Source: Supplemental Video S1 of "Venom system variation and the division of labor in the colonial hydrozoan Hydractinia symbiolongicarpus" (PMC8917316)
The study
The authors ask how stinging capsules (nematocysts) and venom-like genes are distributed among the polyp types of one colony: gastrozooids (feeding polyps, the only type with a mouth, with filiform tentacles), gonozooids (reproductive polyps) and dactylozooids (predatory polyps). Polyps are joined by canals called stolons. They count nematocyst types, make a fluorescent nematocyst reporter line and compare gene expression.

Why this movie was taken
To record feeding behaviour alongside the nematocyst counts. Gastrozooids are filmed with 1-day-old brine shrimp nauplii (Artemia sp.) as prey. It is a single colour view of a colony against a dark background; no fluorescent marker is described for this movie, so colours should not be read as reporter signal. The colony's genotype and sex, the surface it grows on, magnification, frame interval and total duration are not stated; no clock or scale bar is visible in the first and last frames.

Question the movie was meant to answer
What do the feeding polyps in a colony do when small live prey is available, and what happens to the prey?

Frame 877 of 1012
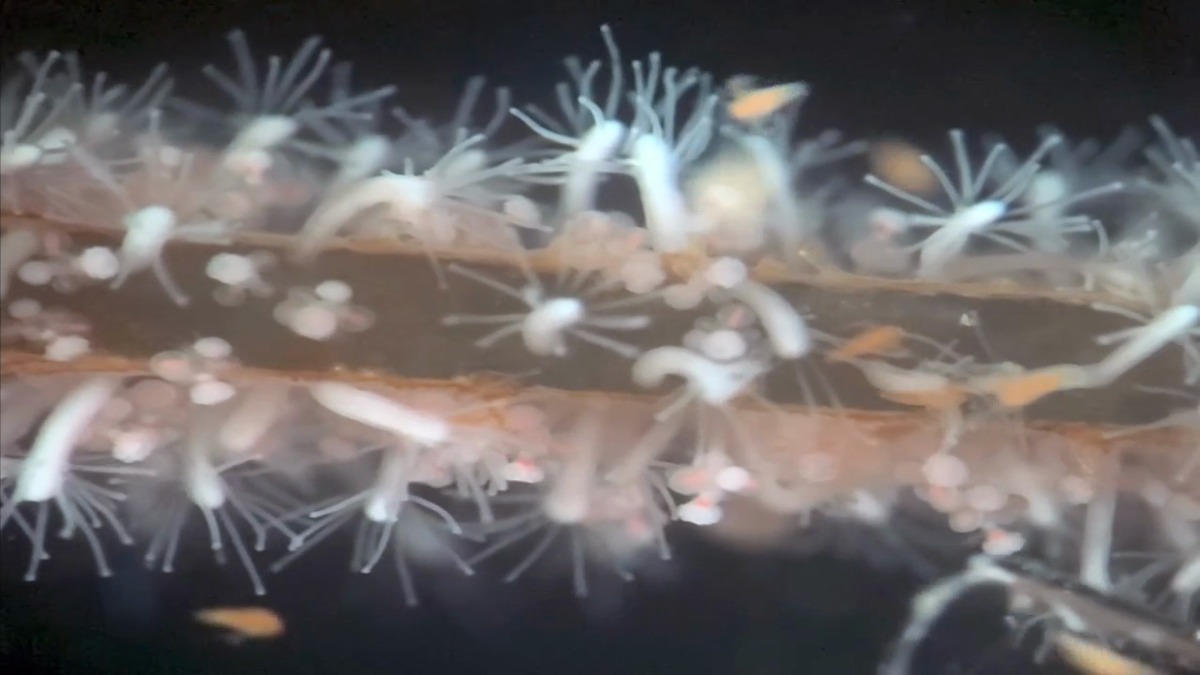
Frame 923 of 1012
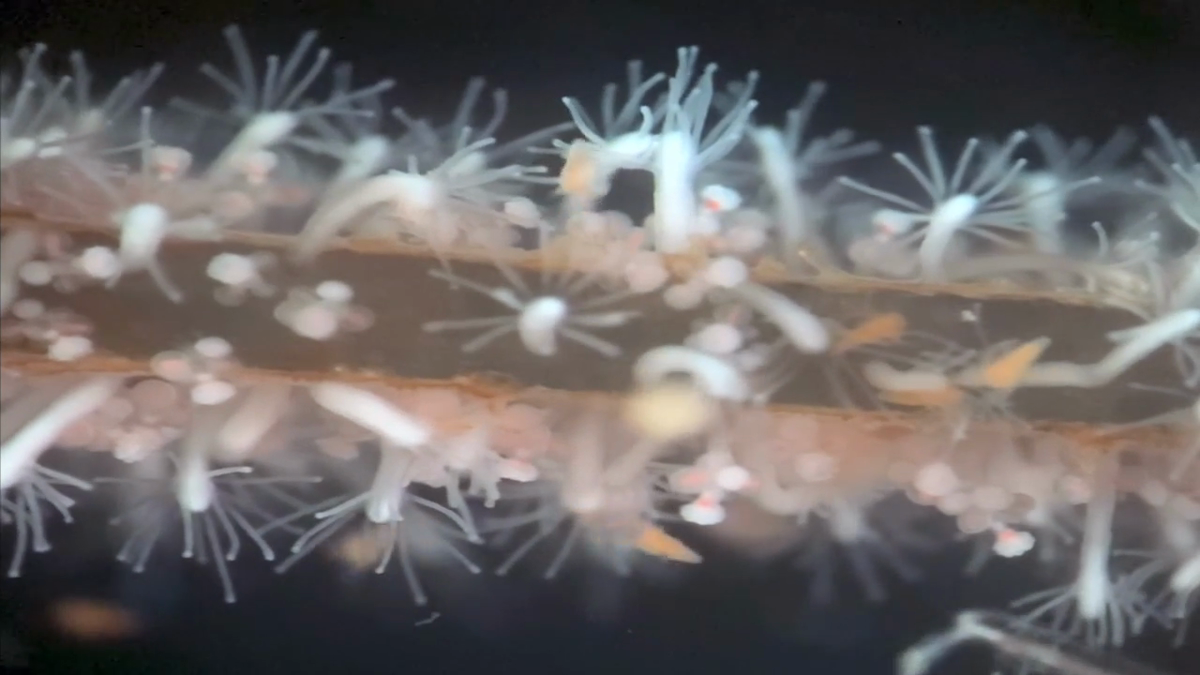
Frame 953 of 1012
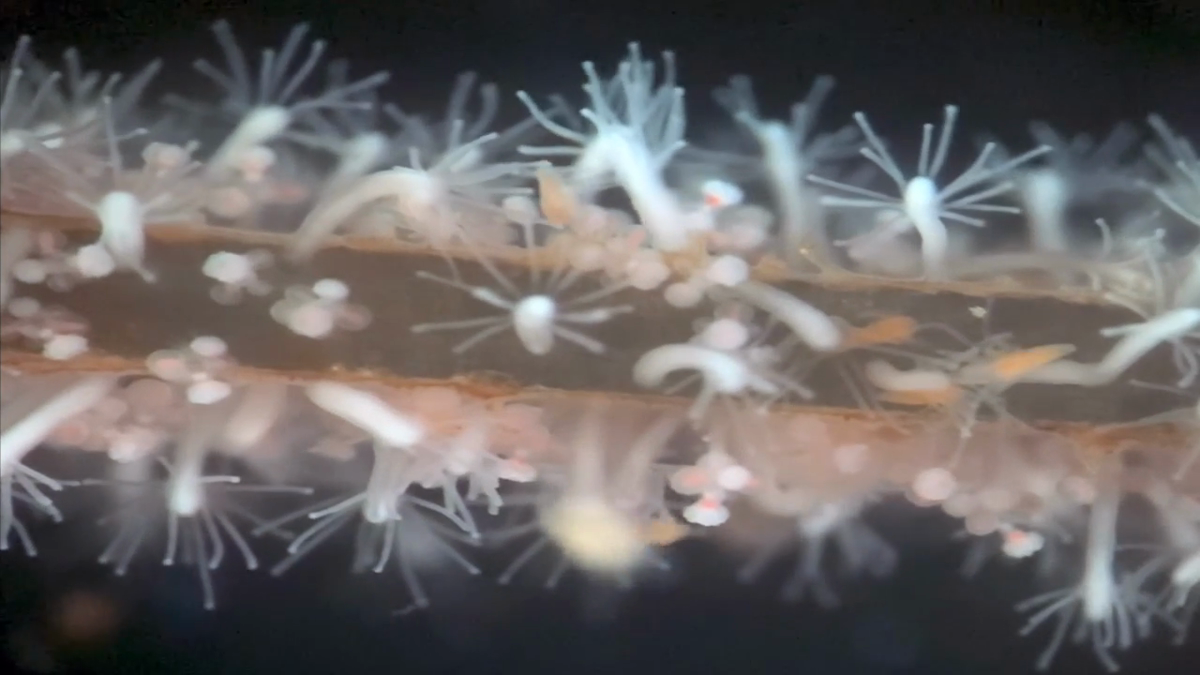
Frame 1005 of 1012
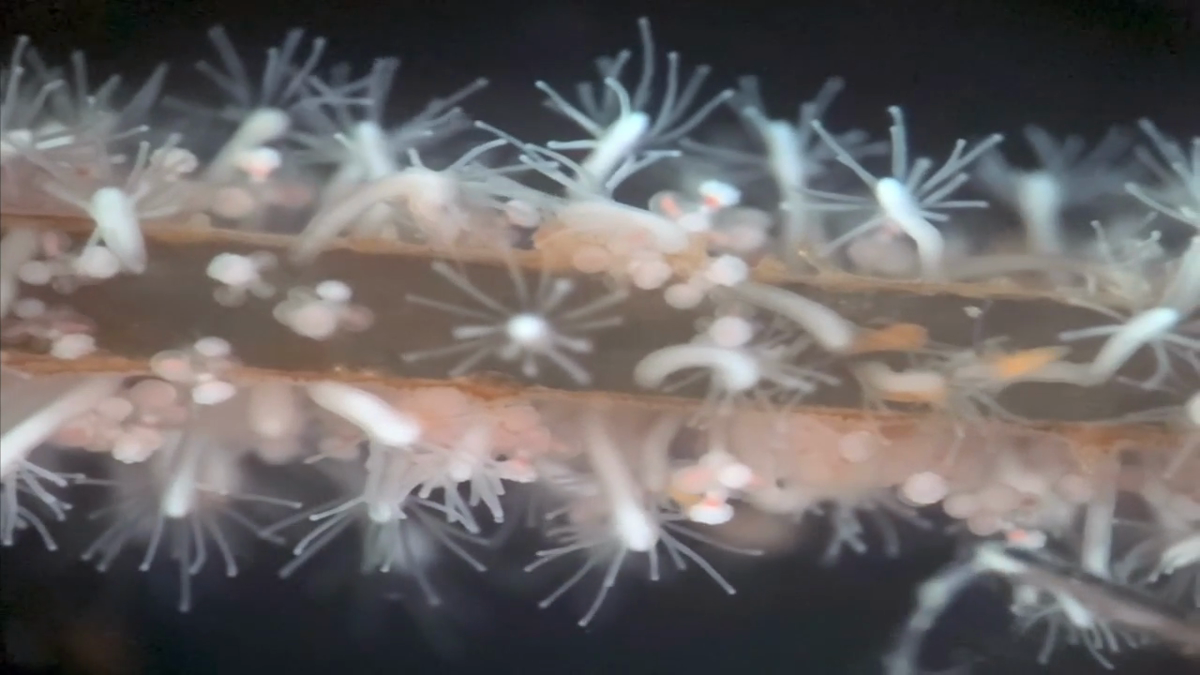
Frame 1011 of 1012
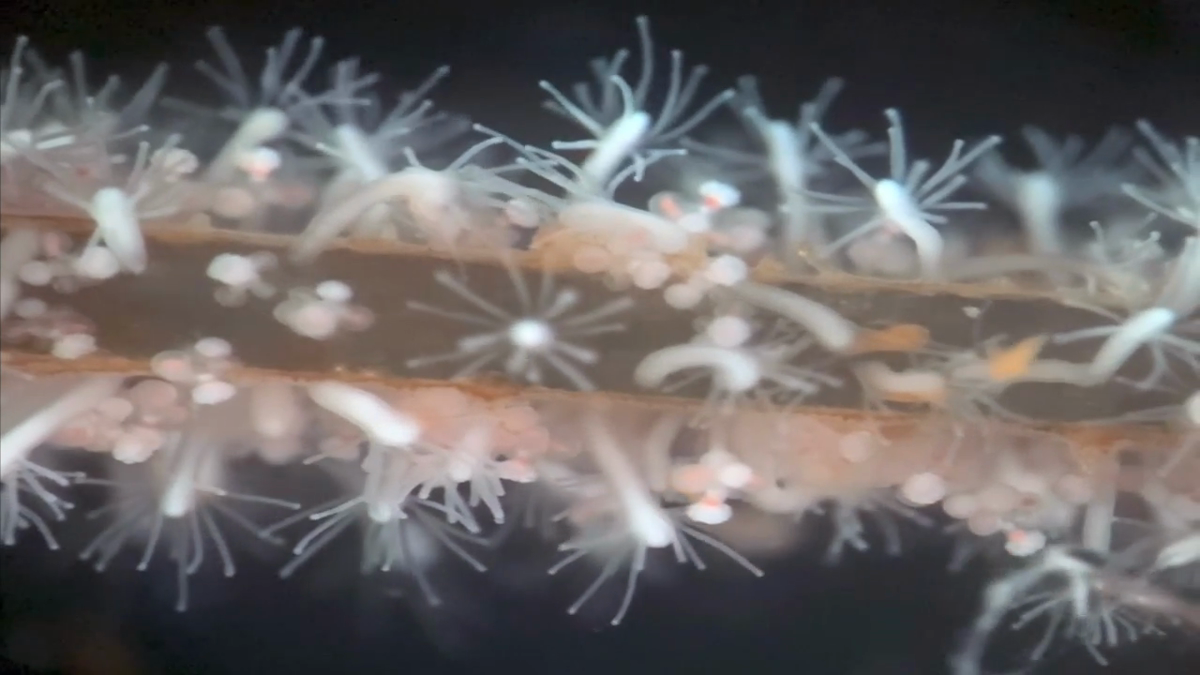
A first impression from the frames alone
Apparent transfer of held prey from one clonemate gastrozooid to its neighbour. The folded polyp holds the nauplius on its outer tentacles from about 890 and no mouth contact is seen. The upright neighbour stays straight for about fifty frames, then tilts from about 943 and lies nearly flat with its oral end at the prey by 987. At the same time the first holder comes free, stands up and tips the other way. The exchange of roles goes beyond a lean toward shared prey. It could mean that a tentacle catch by one polyp is ended by another polyp's mouth. Joined gut cavities would make it unimportant to the colony which mouth feeds. The first holder might simply have been displaced by the second column.

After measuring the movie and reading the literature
Neighbouring polyps converge on one captured shrimp
A feeding polyp drops over a shrimp larva snagged beside its neighbour, but a hand-over is not shown: the supposed first holder was already leaning that way before the catch, and who held the prey cannot be seen.

The hand-over needs two things the view cannot show: that the left polyp (L) alone held the nauplius, and that the right polyp's (R's) mouth took it. Neither could be tested. What is seen is one nauplius snagged between two gastrozooids and R ending over it.

The film is continuous after its titles and steady during the event. L's posture was misread. At 641-711 it lies about 80 degrees to the left, beside prey held by the upper-left polyp. From about 725 it swings back, is upright by 795, and leans 38-45 degrees right by 865-879. Only then does the nauplius arrive, passing over R's crown (883-889) and L's head (891-897) before lodging on L's far side. L's fold is therefore mostly an earlier swing, although a nauplius brushed it at 813-829 and could have added to it.

R was not still either. Its right edge moves right from 664 px (853) to 696 (931), while L's head presses toward it, then left to 608 by 973. Between 937 and 961 the prey drops 41 px, while a tracked L tentacle tip stays level. This is against that tentacle carrying the prey; it does not show which one did. L finally leans 40-42 degrees right, close to its pre-catch angle. The exchange of roles is largely L resuming its lean.

Some evidence runs the other way. From 893 to 955 the prey lies on L's side, and L ends free of it. Horizontal tentacles between R's ring and the lodging site were there beforehand, but overlap and focus leave their owner uncertain.

I picked seven held-prey sites by eye. A neighbour clearly converged at three, including this one, and ambiguously at a fourth. The other three could not be scored. At the comparison sites with convergence the first holder stayed with its prey. A clear exchange of holder was seen at none of the seven.

The authors' caption already says that surrounding gastrozooids may bend toward a neighbour's prey, and that ingestion is not shown. The text describes single-polyp feeding, and the figures opened and the supplementary still do not show this event. A review lists bending and capture as usual behaviour. In a relative, food spreads through the colony after one polyp eats.

My reading is converging feeding bends on prey in overlapping tentacles, about 72%. The cause of R's bend, whether touch, prey chemicals or colony signals, is untested. A true hand-over stays possible at 12-15%; a second viewing angle would decide it.

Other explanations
1. True hand-over: L's tentacles alone hold, R's mouth takes over (about 15%). For: the prey lies against L's side at 893-955 and ends under R's oral end; L ends free of it. Against: L's fold predates the catch, its final lean is the earlier one, the prey passed over R's crown first, mouth contact is not seen, and clear exchange is 0 of 7 sites. Needed tests that cannot be run: tentacle ownership, mouth contact, gut content.
2. Mechanical displacement only: a touch-evoked or spontaneous bend of R that happens to land on the prey (about 9%). For: L's head presses toward R as R is displaced right (853-931), the reversal is abrupt, L's tentacles move with R; L shows that polyps make large swings without holding prey. Against: R ends exactly over the prey, as at the lower edge.
3. Escape or dropping of the prey beneath R (about 4%). For: ingestion is not seen. Against: no nauplius is seen leaving after 987.
4. Drift, splice or repeated frames: excluded for 181-1011.

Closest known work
Nearest: PMC8917316 (opened, source). Same movie; it already says neighbours bend toward a polyp's prey. Left over: only that L swung back before the catch and that exchange of holder was not seen, which are details and not a new behaviour.
PMC12464821 (opened): lists polyp bending and tentacle-to-mouth feeding in Hydractinia, and coordinated colony responses to external stimuli (citing Josephson 1961, not opened); does not describe two polyps on one prey.
PMC4567339 (opened): food given to one Podocoryna polyp spreads through the colony; sharing is internal and after ingestion.
PMC7098123 (opened): review, no prey sharing in the passages returned.
PMC10512838 (abstract opening only): nervous system of hydroid colonies.
Ten searches allowed, eight used: no closer open paper; older hydroid literature is not covered.

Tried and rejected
Withdrawn from my first version: R's column position at row 160 as a weighted mean, because its window takes in L's head once the two meet; replaced by R's right-hand edge at row 165, which is free of L. In a check the edge values at rows 185 and 205 caught background polyps and are unusable, as are row 165 at 865 and 877 (a nauplius in front). L's angle depends on threshold (7 deg at 851; 19 at 853) and cannot be measured at 913-973, when L and R merge. Whole-column segmentation of R merged with gonozooids. Colour tracking of prey fails before about 890 and after about 985. Sharpened enlargements did not settle tentacle ownership. The seven sites were picked by eye, not by a blind rule, and out-of-focus captures (such as lower right, 323-418) were left out. Whether the nauplius at 805-853 is the one at 883 was not established. Frame interval is unknown, so no times are given.

